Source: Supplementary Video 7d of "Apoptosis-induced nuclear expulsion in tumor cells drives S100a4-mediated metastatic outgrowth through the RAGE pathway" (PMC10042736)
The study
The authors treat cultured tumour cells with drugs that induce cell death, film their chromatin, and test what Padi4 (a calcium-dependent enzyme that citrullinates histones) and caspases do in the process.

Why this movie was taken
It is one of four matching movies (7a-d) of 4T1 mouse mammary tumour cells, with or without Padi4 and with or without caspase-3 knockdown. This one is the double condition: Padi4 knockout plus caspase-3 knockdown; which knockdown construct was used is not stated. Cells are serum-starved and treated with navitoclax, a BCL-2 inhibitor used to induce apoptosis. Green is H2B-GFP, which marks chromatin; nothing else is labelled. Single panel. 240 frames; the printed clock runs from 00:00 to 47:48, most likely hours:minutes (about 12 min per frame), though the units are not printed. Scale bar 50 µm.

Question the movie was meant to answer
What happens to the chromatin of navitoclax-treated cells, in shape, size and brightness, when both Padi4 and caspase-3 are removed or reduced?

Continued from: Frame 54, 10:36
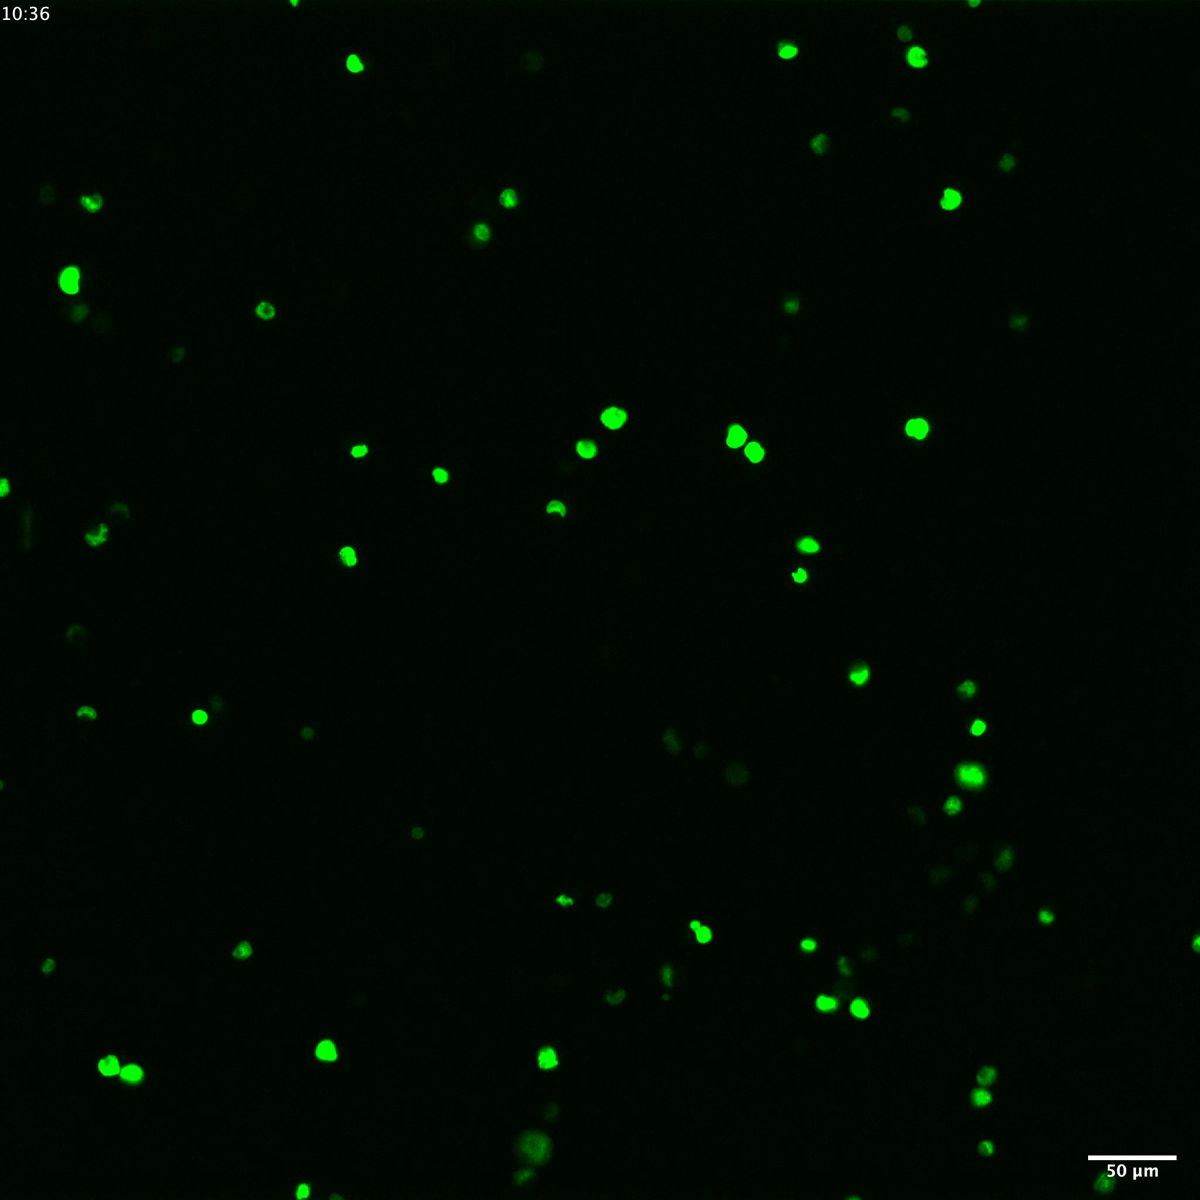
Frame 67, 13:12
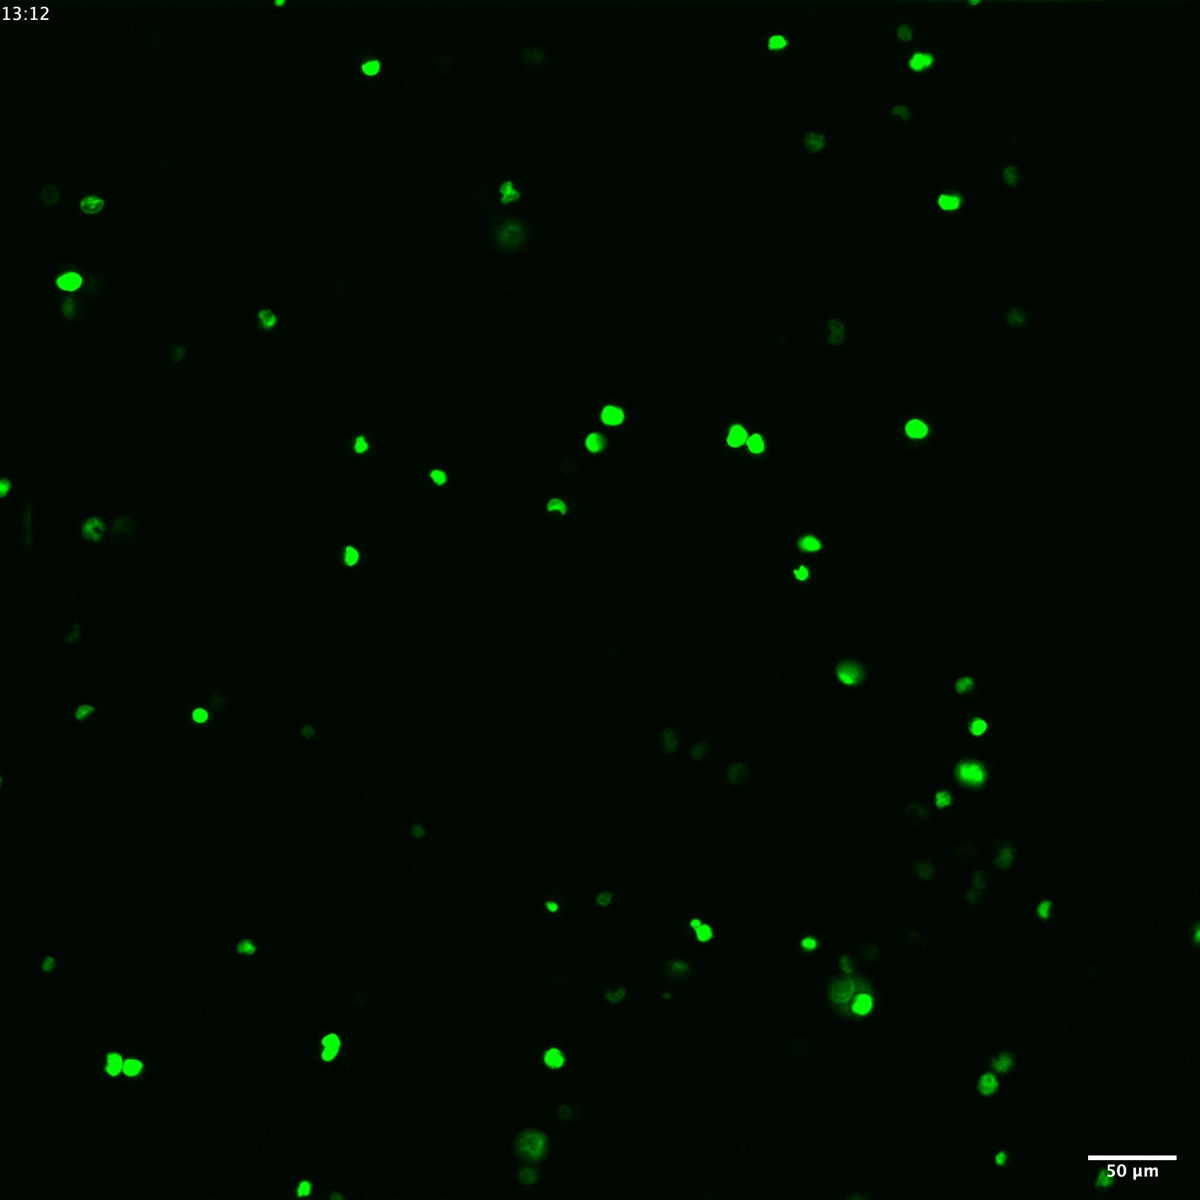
Most cells still keep whole nuclei, but one now looks like real chromatin expansion. Near the bottom, the cloud that appeared at 10:00 has not re-formed a compact nucleus after three hours; it is about 18 µm wide and shows textured chromatin with a brighter rim. Internal detail without return to a sharp nucleus, and loss of movement, favour a swollen nucleus with loosened chromatin in a dying cell, though residual blur remains possible.

In the lower cluster, one nucleus softens by 11:00 and becomes a broad halo by 12:00. At 13:12 a ring about 15 µm wide lies inside it, where a dimmer nucleus already lay. The halo changes shape and position from frame to frame, so a cell climbing out of focus over that neighbour is likelier than leaking chromatin.

The solitary condensed nucleus stays near 8.5 µm, smooth and unfragmented. At the upper left, a patchy nucleus settles into an oval with chromatin gathered at its rim and in one thick patch. In other apoptotic cells chromatin gathers beneath the envelope like this before break-up; here it stops there. The double loss has not blocked condensation or occasional swelling.

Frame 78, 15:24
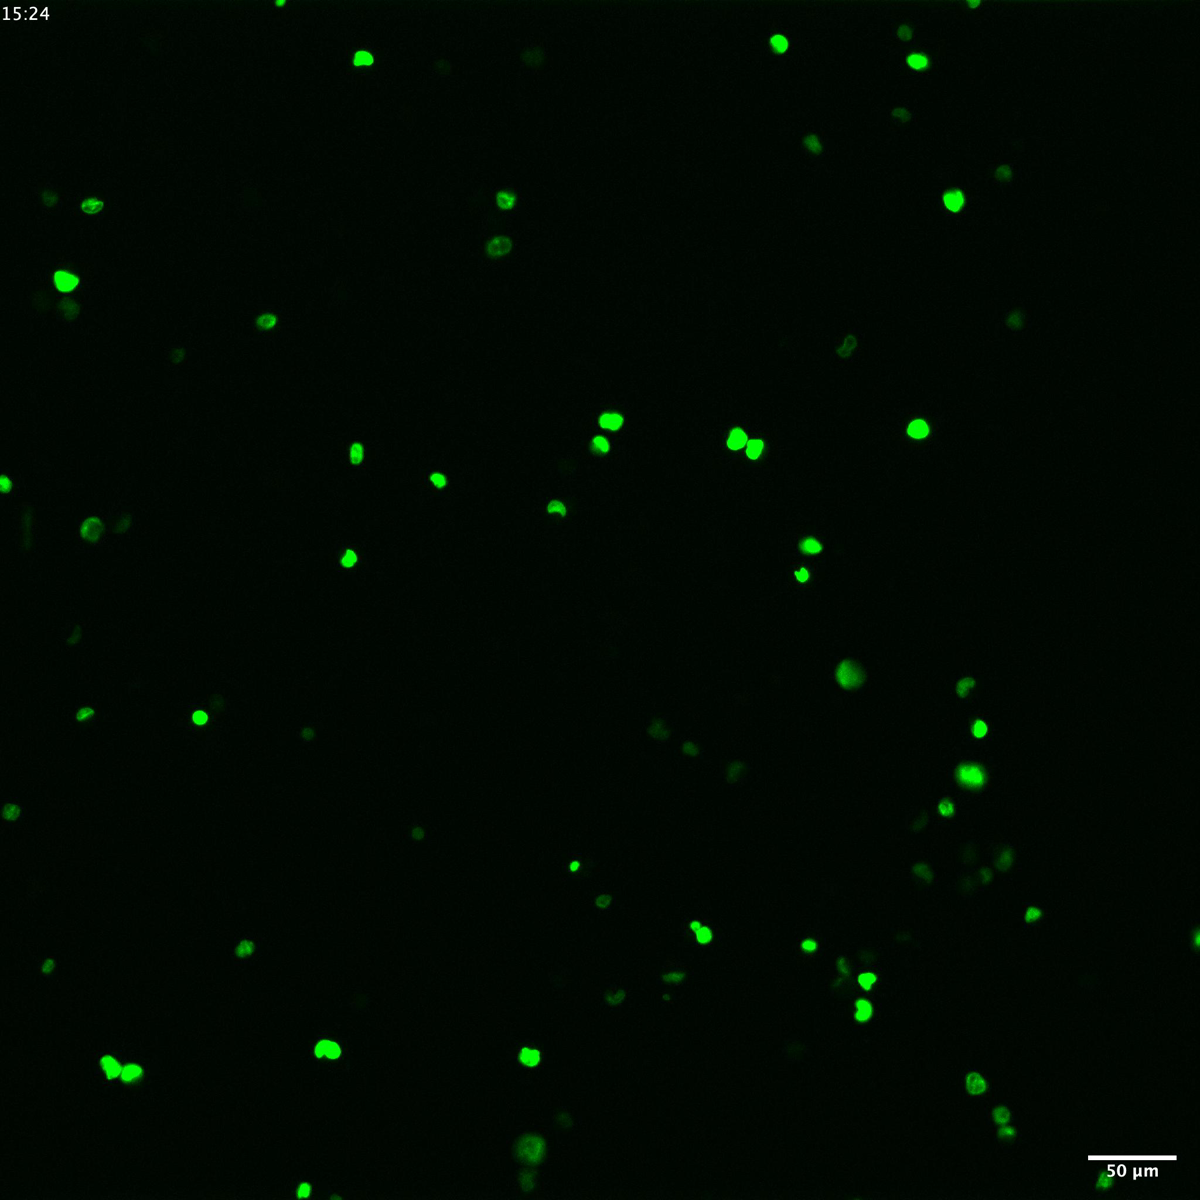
More cells come to rest with their chromatin redistributed but not broken up. The faint disc in the upper pair sharpens by about 14:24 into an oval nucleus with chromatin along its rim and a bar between two pale compartments. A dim nucleus on the upper right, compact until about 12:30, opens into a rim-stained dumbbell by 14:30. Both then hold those shapes to 15:24. In other apoptotic cells, chromatin gathering under the envelope is an early condensation stage that normally leads on to fragmentation; stopping here would fit weak caspase-3 execution, though folded living nuclei could look similar.

In the lower cluster, the halo is a broad cloud at 13:36, but by 14:00 a compact bright nucleus sits there and stays beside its partner, confirming a focus change.

The swollen nucleus near the bottom stays about 18 µm wide and still, over five hours after first spreading, so decondensation in a dead or dying cell is now likelier than a passing lift. The condensed nuclei stay smooth and unfragmented. One small, dense nucleus, about 6 µm, still wanders about 26 µm. Widespread collapse is absent.

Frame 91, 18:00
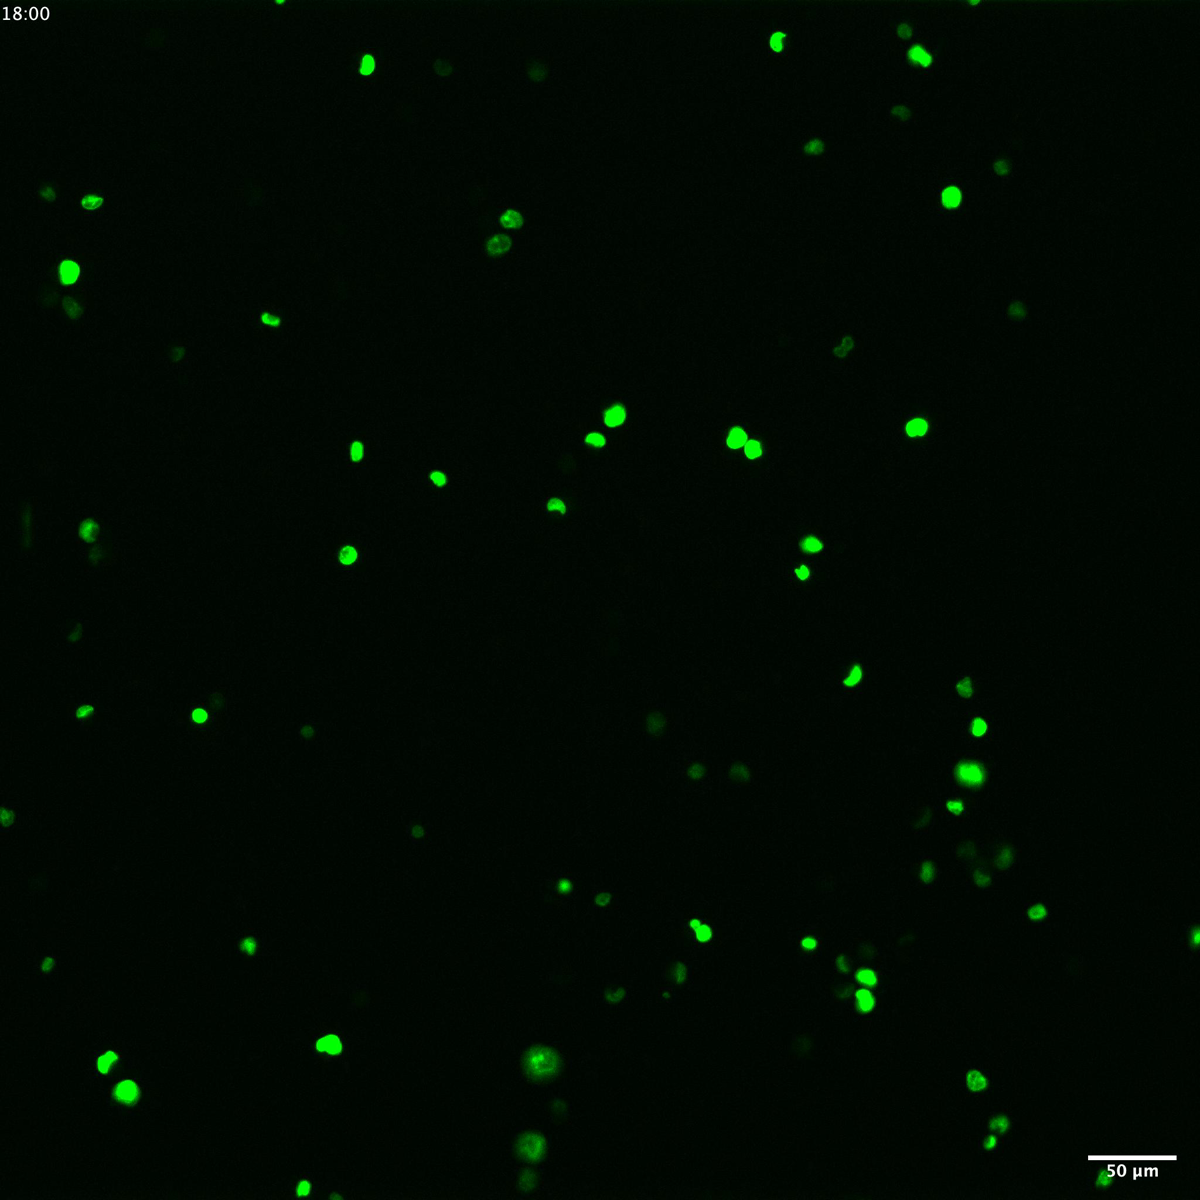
One cell near the bottom now gives the strongest evidence so far for real chromatin expansion. Its bright nucleus stays compact, about 12 µm wide, until 17:24, then within one 12-minute step opens into a rounded body about 20 µm wide, with H2B-GFP concentrated in specks and along a sharp rim. At 18:00 it is about 22 µm wide with an uneven core in a diffuse halo. The total signal does not fall, so the same chromatin is spread over a larger volume. The crisp specks and rim, beside a swollen neighbour whose focus has not changed, argue against simple defocus.

Such an abrupt change after hours of mobility suggests a threshold failure, perhaps lamina weakening or membrane permeabilisation with water entry, loosening chromatin. If so, expansion does not strictly require Padi4. In neutrophils, elastase can decondense nuclei without citrullination, whereas calpain did not do so without PAD4 (PMC6817590), so the responsible protease here is open.

Elsewhere, the diffuse disc in the right-hand group becomes a compact crescent, fitting defocus. The condensed nuclei remain unfragmented.

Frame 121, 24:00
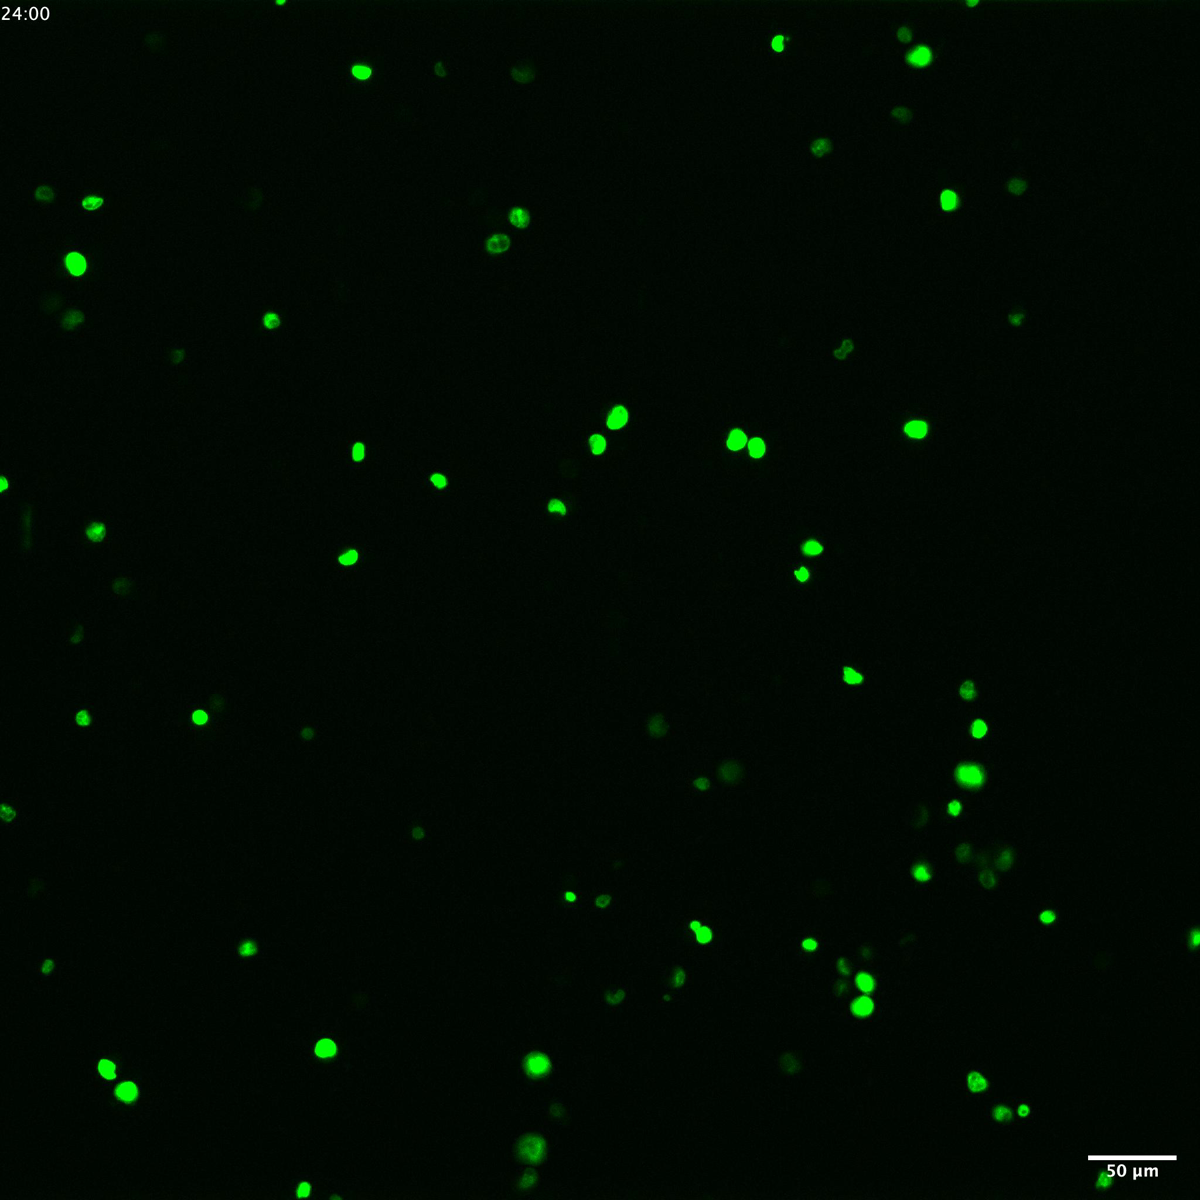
The nucleus that opened at 17:36 contracts again but does not return to its old state. By 19:00 it has a smooth, bright core within a halo, and at 24:00 it is about 16 µm wide, down from about 22. It never regains a sharp edge and has stopped turning or travelling, so swelling followed by settling of chromatin in a dead cell fits better than a passing change of depth. It now resembles the haloed nucleus in the right-hand chain. Its textured neighbour below stays about 18 µm wide.

Stillness is spreading through the population: typical movement between frames falls to about half its early value, and roughly half the nuclei now keep one outline and place. Most of these are compact, and none has broken into fragments. This probably marks death or energy failure cell by cell, because living nuclei here had been reshaping constantly; quiescence from starvation cannot be excluded. Others still move, some by 20–30 µm.

The small, dense nucleus above these cells stays about 6 µm wide. Twenty-four hours without break-up despite widespread arrest fits weakened apoptotic execution, but no death marker confirms it.

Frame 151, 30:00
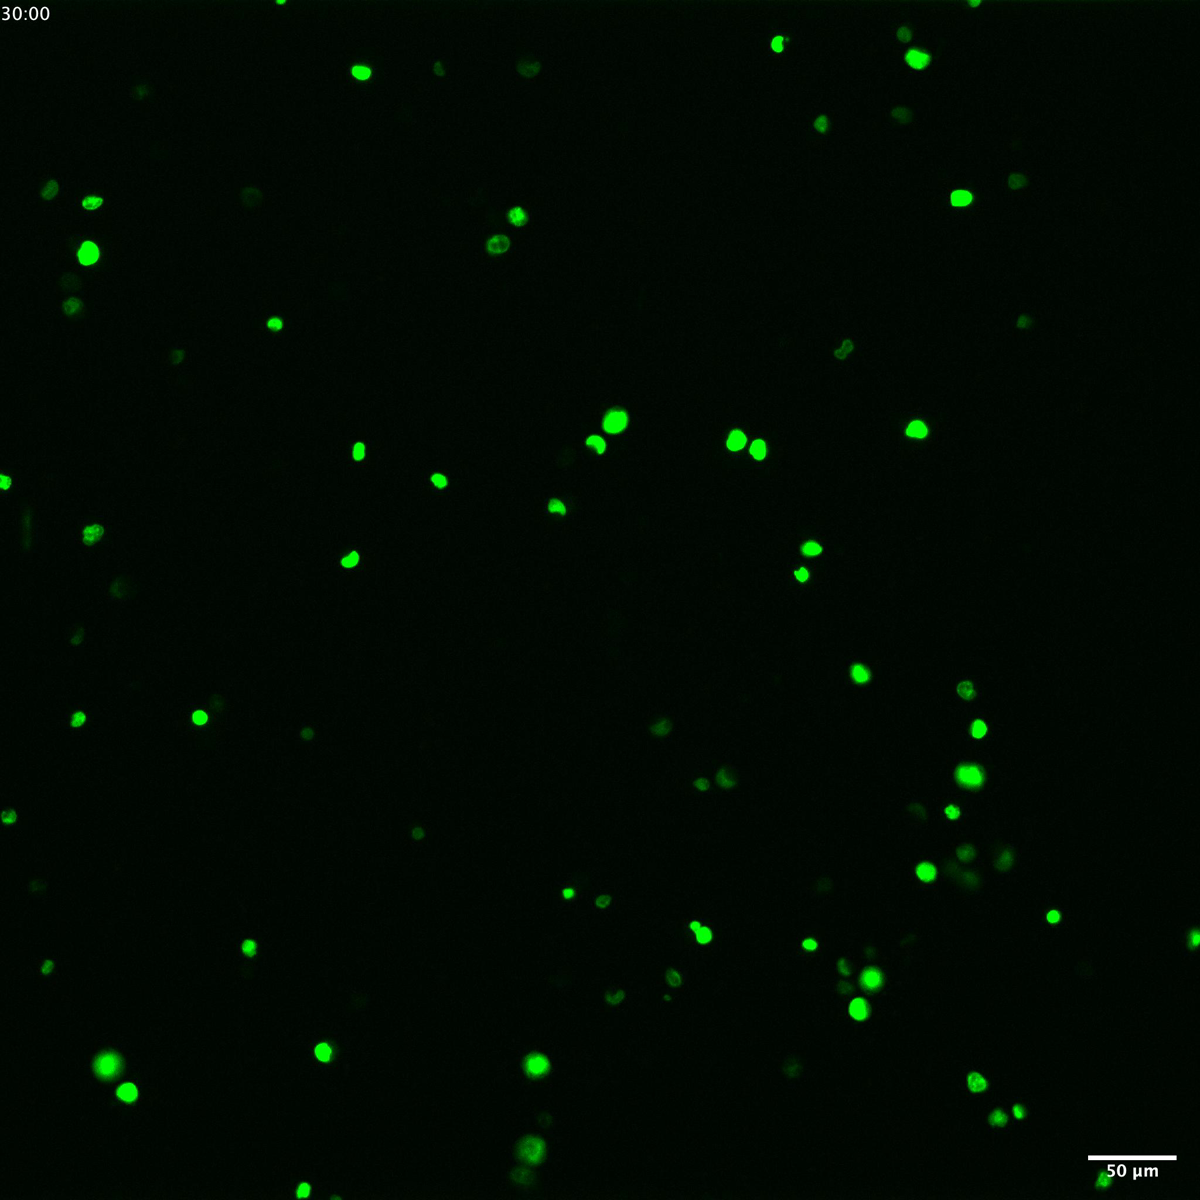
Two more nuclei abruptly take on a round, soft-edged form and then become still, while the rest of the population keeps its chromatin intact. In the lower-left pair, the notched nucleus keeps changing shape through 27:12, but at 27:24 it is a notchless body about 18 µm wide, with a bright core in a diffuse halo, and stays so to 30:00. In the lower cluster, a nucleus narrows beside its partner, then at 27:48 rounds and softens to about 14 µm. Both resemble the haloed nuclei near the bottom and in the right-hand chain.

The shared sequence, active reshaping, then a change within 12 minutes, then stillness, fits nuclear swelling as lamina or membrane integrity fails at death. Both cells touch partners they could have climbed, so a lasting lift is not excluded.

Several compact nuclei also stop changing in these six hours, without fragmenting. A minority still move, by up to about 18 µm, and reshape their nuclei. The double loss therefore accompanies slow, unsynchronised arrest, with condensation or softening of single nuclei rather than widespread break-up.

